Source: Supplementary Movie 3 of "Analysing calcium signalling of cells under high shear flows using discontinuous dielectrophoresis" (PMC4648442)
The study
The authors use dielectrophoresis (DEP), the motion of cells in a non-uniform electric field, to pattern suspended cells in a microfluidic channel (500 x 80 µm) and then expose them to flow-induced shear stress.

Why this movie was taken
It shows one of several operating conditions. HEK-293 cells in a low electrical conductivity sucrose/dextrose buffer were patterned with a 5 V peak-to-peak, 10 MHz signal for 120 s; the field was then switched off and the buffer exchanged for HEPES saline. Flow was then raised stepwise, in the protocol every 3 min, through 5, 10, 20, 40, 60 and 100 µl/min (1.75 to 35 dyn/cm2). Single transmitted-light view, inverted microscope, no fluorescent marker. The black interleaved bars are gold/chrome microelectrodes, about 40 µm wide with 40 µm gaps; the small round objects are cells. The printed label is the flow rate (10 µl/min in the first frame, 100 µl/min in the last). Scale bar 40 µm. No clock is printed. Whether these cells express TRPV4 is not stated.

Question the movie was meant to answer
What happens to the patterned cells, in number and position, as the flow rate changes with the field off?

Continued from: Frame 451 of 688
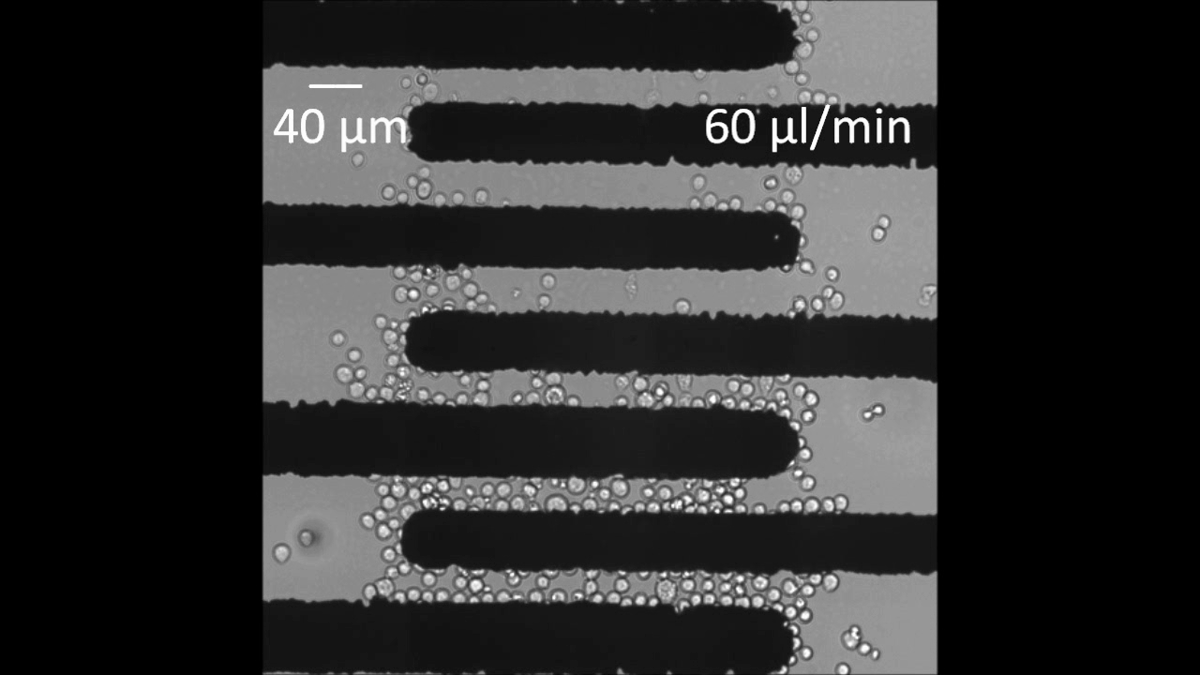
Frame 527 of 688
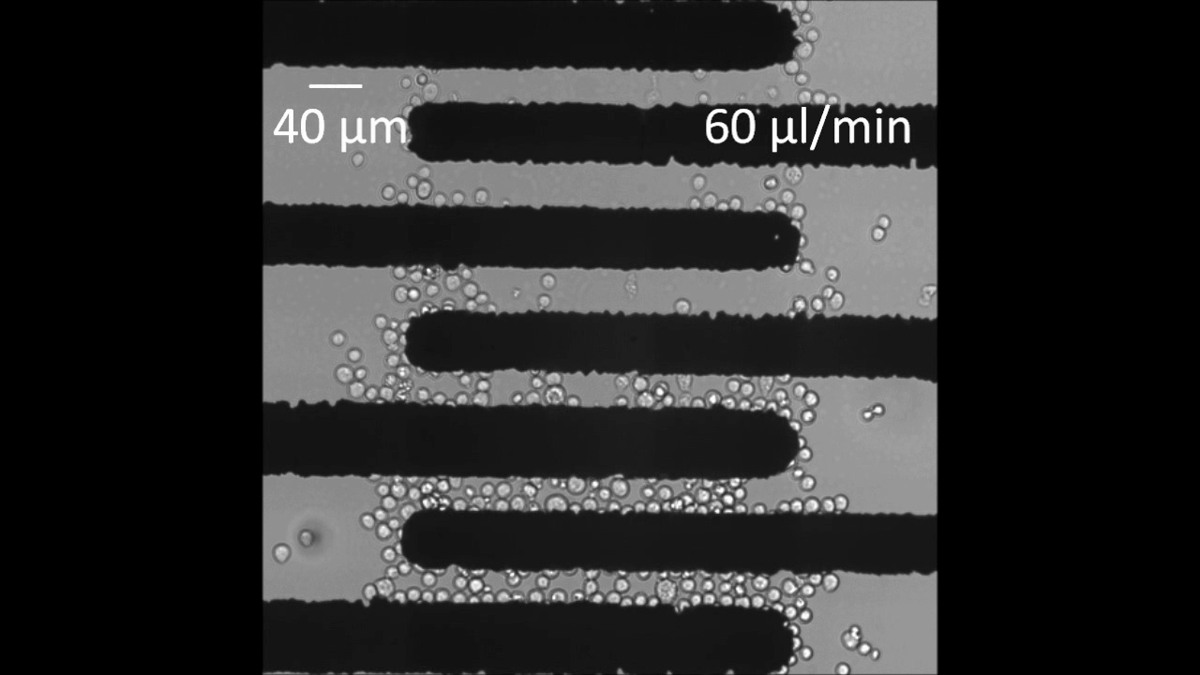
The remaining HEK-293 cells did not visibly change at about 21 dyn/cm2: their adhesions balance roughly 1.8 nN of drag each. I can match cells in the crowded gaps, along the electrode tips and in the exposed pairs, with no loss, rolling or further lean. The tapered cells keep their outlines, and the thread on the pale body stays attached.

The larger losses so far appear across the changes of flow, which fits a population with uneven adhesion in which each increase removes or resettles the few cells whose limit is exceeded. They cannot be timed more closely. Passing cells suggest that each stretch lasts only seconds of a step meant to last minutes, so gradual, bond-by-bond losses may have happened unseen between stretches. The refractile cell that crept steadily at 40 µl/min and then disappeared shows that such slow failure is possible.

Occasional unattached cells still cross as long, faint streaks without joining. Since no held cell in view visibly leaves, they probably come from upstream. Survival here still cannot separate adhesion strengthening from high initial strength.

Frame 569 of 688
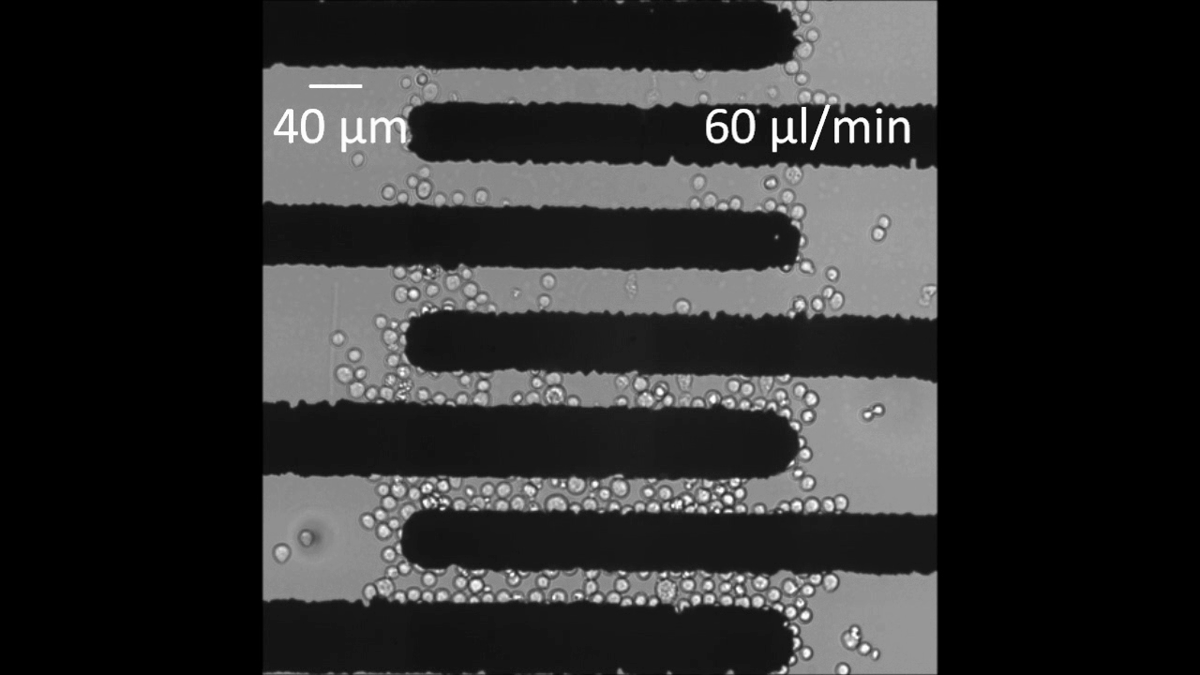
The HEK-293 pattern is almost unchanged: adhesion still balances about 21 dyn/cm2. I can match the cells near the electrode tips, in the crowded gaps and in the exposed pairs, with no loss, rolling or further lean. The small clusters in the sparse gaps keep their arrangement too.

One slow movement is visible. A small body gradually emerges from over an electrode onto its downstream edge, beside a row of held cells in a crowded gap. It is probably a cell fragment or small cell that had little grip on the metal and is being pushed along by the flow. Material hidden over the electrodes can therefore enter the visible gaps, which complicates any count.

Few unattached cells now cross, as long, faint streaks, and none shifts the held cells it passes. For scale, this shear lies in the range usually quoted for arteries and well above estimates for kidney tubules, yet the cells keep their outlines with no obvious blebbing or rupture. The next step, to 35 dyn/cm2, would raise drag to roughly 3 nN per cell and test the remaining reserve.

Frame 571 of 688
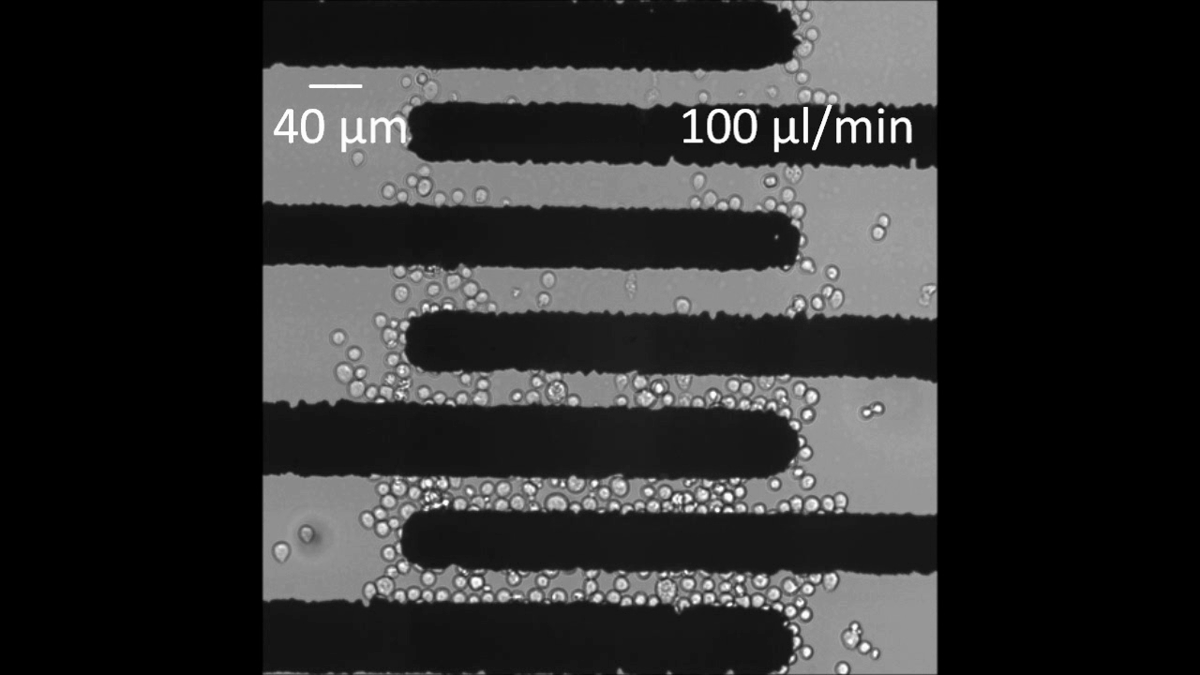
At 100 µl/min, wall shear reaches about 35 dyn/cm2 and drag roughly 3 nN per cell, and the HEK-293 cells deform further while most adhesions hold. Isolated cells that had begun to taper, including one well outside the array and some in the sparse gaps, are now clearly pear-shaped. Their broad ends face downstream, toward the sparse end of the array, and their narrow ends face upstream. The lone cell's outline is about a quarter longer than at 10 µl/min with hardly any change in width. The likely cause is drag pushing each cell body forward while contacts near its upstream edge stay fixed, stretching the membrane and underlying cortex between them. Cells in the open gaps sit typically about 0.8 µm, and at most 3–4 µm, further downstream.

Because the elongation has grown step by step with flow, upstream anchors and graded cell stretching probably contribute along with tilting, though membrane tethers remain possible. The refractile cell that had advanced beside a tip is gone, and bright cells in some crowded spots have rearranged, but there is no general detachment. Such stretching could load mechanosensitive channels, but this view cannot show whether calcium enters.

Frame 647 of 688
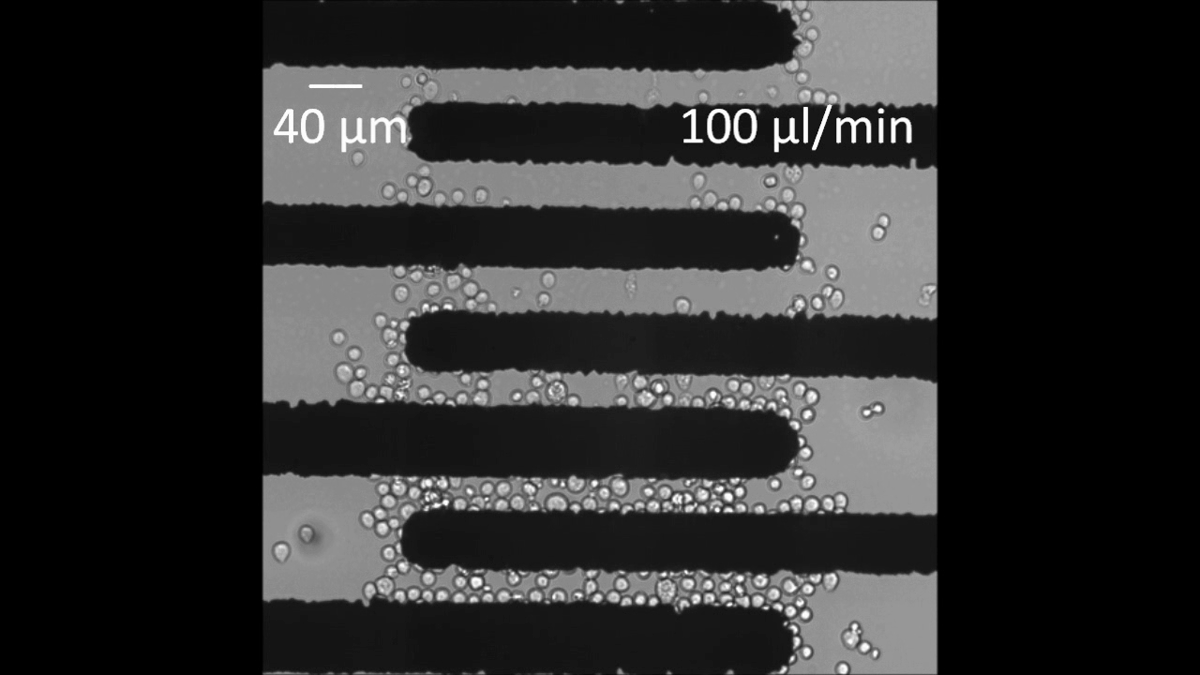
The HEK-293 cells hold steady at about 35 dyn/cm2: adhesion and cell stiffness together balance roughly 3 nN of drag. I can match cells in the crowded gaps, at the electrode tips and in the exposed pairs, with no convincing loss, sliding or rolling.

The pear-shaped cells keep their narrow upstream ends and broad downstream bodies without lengthening further. Membrane tethers under constant force would often keep growing, so this arrest fits better with tension in the actin cortex and membrane balancing the pull between fixed contacts and the pushed cell body. The deformation may have developed during a cut, so its speed, and whether it would reverse if flow stopped, remain unknown. No cell obviously blebs or ruptures.

The pale granular body and its thread also remain, so strong attachment still need not require an active cell. I see no clear passing cells now, perhaps because loose cells upstream have mostly washed away, though faster cells would also blur more.

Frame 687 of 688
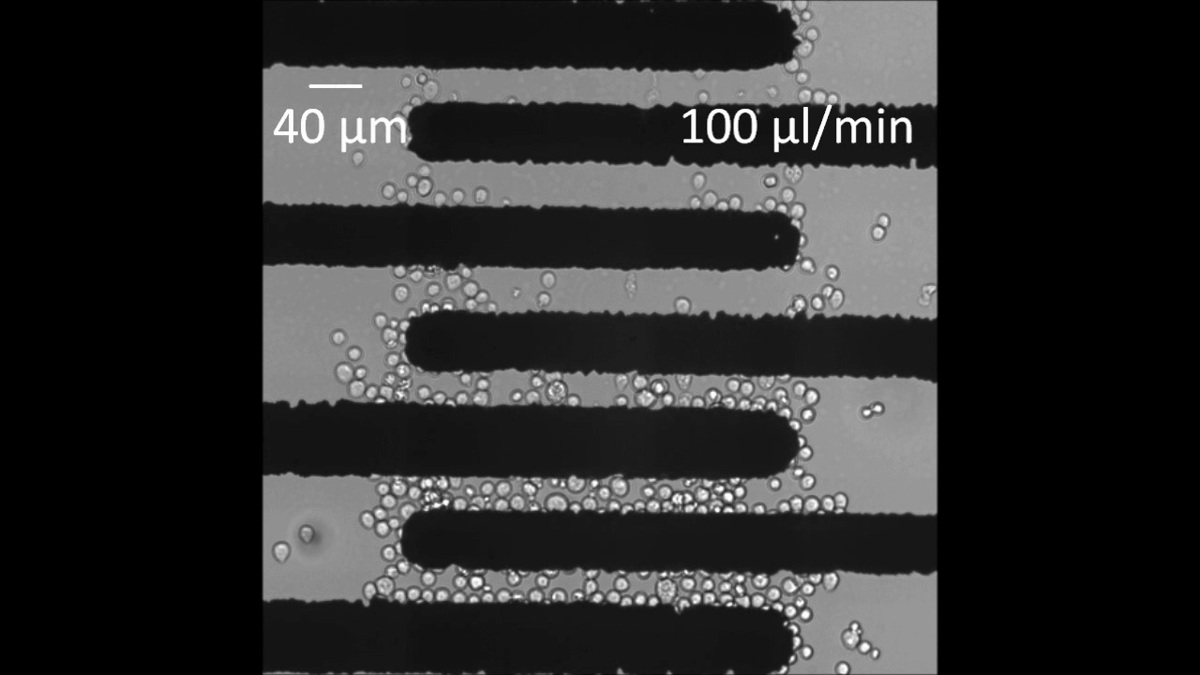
The HEK-293 pattern did not visibly change during this last stretch: adhesion still resists about 35 dyn/cm2. I can match cells in the crowded gaps, at the electrode tips and in the exposed pairs, with no loss, sliding or rolling. The pear-shaped cells keep their narrow upstream ends without lengthening further, so the balance between upstream contacts, cell stiffness and drag is stable over the time shown.

Across the visible flow steps, a tenfold rise in shear removed or moved only a minority of cells, mostly bright ones perched over others, and shifted or deformed the rest by micrometres. DEP placed the cells, but contacts formed during or after patterning keep them there. The saline seems to matter: in the study's companion movie without the exchange to HEPES saline, HEK-293 cells mostly wash off by 40 µl/min and almost none remain at 60. Their molecular nature is unresolved, and retention does not prove viability. For calcium work, stable positions would let each cell be followed under shear, though deformation at the highest flow could itself add a mechanical stimulus.

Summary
Positive DEP had gathered the HEK-293 cells at electrode edges, tips and gaps. With the field off, cells stay only if their contacts with the floor, and partly with neighbours, resist drag. At 10 µl/min (frames 91–209, about 3.5 dyn/cm2) the pattern held while loose cells streamed past toward the sparse end; one refractile body slowly pivoted. Each flow increase then moved held cells in the open gaps downstream, typically by 0.4–0.8 µm and by 2–4 µm at most: at 20 (frame 211), 40 (frame 331), 60 (frame 451) and 100 µl/min (frame 571, about 35 dyn/cm2). A few bright, probably perched cells or bodies moved or vanished across each increase. At 40 µl/min one relocated by about 15 µm, crept a further 1.3 µm during the hold, and was gone at 60. Exposed cells tapered progressively, clearly by 60, and were pear-shaped at 100, narrow ends upstream. Most cells did not move during the holds shown. The protocol gives 3 min per step, but the picture jumps at each label change and loose cells move at speeds that suggest only seconds per step are shown, so slow losses may have been missed.

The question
With the field off, most visible patterned cells stay through a tenfold rise in flow. Comparing frames 91 and 687, the same edge rows, crowded gaps and isolated pairs remain. Roughly ten refractile or small objects visibly leave or relocate, beginning at 20 µl/min, and a few others emerge from over the electrodes. Floor-attached isolated cells end a few micrometres downstream without rolling away. The movie answers position clearly for exposed cells, but number only partly: crowded clusters are hard to resolve, and the electrodes hide cells above them. The 5 µl/min step is not shown. In the companion movie without the exchange to HEPES saline, most HEK-293 cells are gone by 40 µl/min and nearly all by 60, so retention here probably depends on the saline, not only on the earlier patterning. The molecular basis is not shown.

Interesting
First, isolated cells taper more with each flow increase, while most cells in crowded gaps look round. Upstream anchors may hold while drag stretches the cell, and neighbours may shelter one another. I am confident of the shape and fairly unsure of the shielding. Membrane and actin labels, reversing or stopping the flow, and actin inhibitors would test this; a calcium indicator would show whether stretched cells respond differently.

Second, a pale granular body, probably a damaged cell, stays attached throughout, and its thread trails downstream. Yeast, which lack integrins, also keep their pattern up to 100 µl/min in the companion movie with the HEPES exchange. Sticking may therefore be passive and non-specific, perhaps because salt screens charge repulsion or divalent ions bridge surfaces. I am moderately sure; viability dye, fixed cells, integrin blocking, or varying ionic strength and divalent ions separately would test it.

Third, perched cells yield differently from floor-attached ones. The refractile cell creeps steadily at constant flow before it disappears, and in an exposed cluster a small bright body works about 15 µm across a larger cell between 10 and 100 µl/min without leaving it. Cell–cell contacts may be the weak, slowly failing ones. I am confident of the movements and unsure of the heights; side views or focus stacks, and continuous recording of a whole step, would test this.

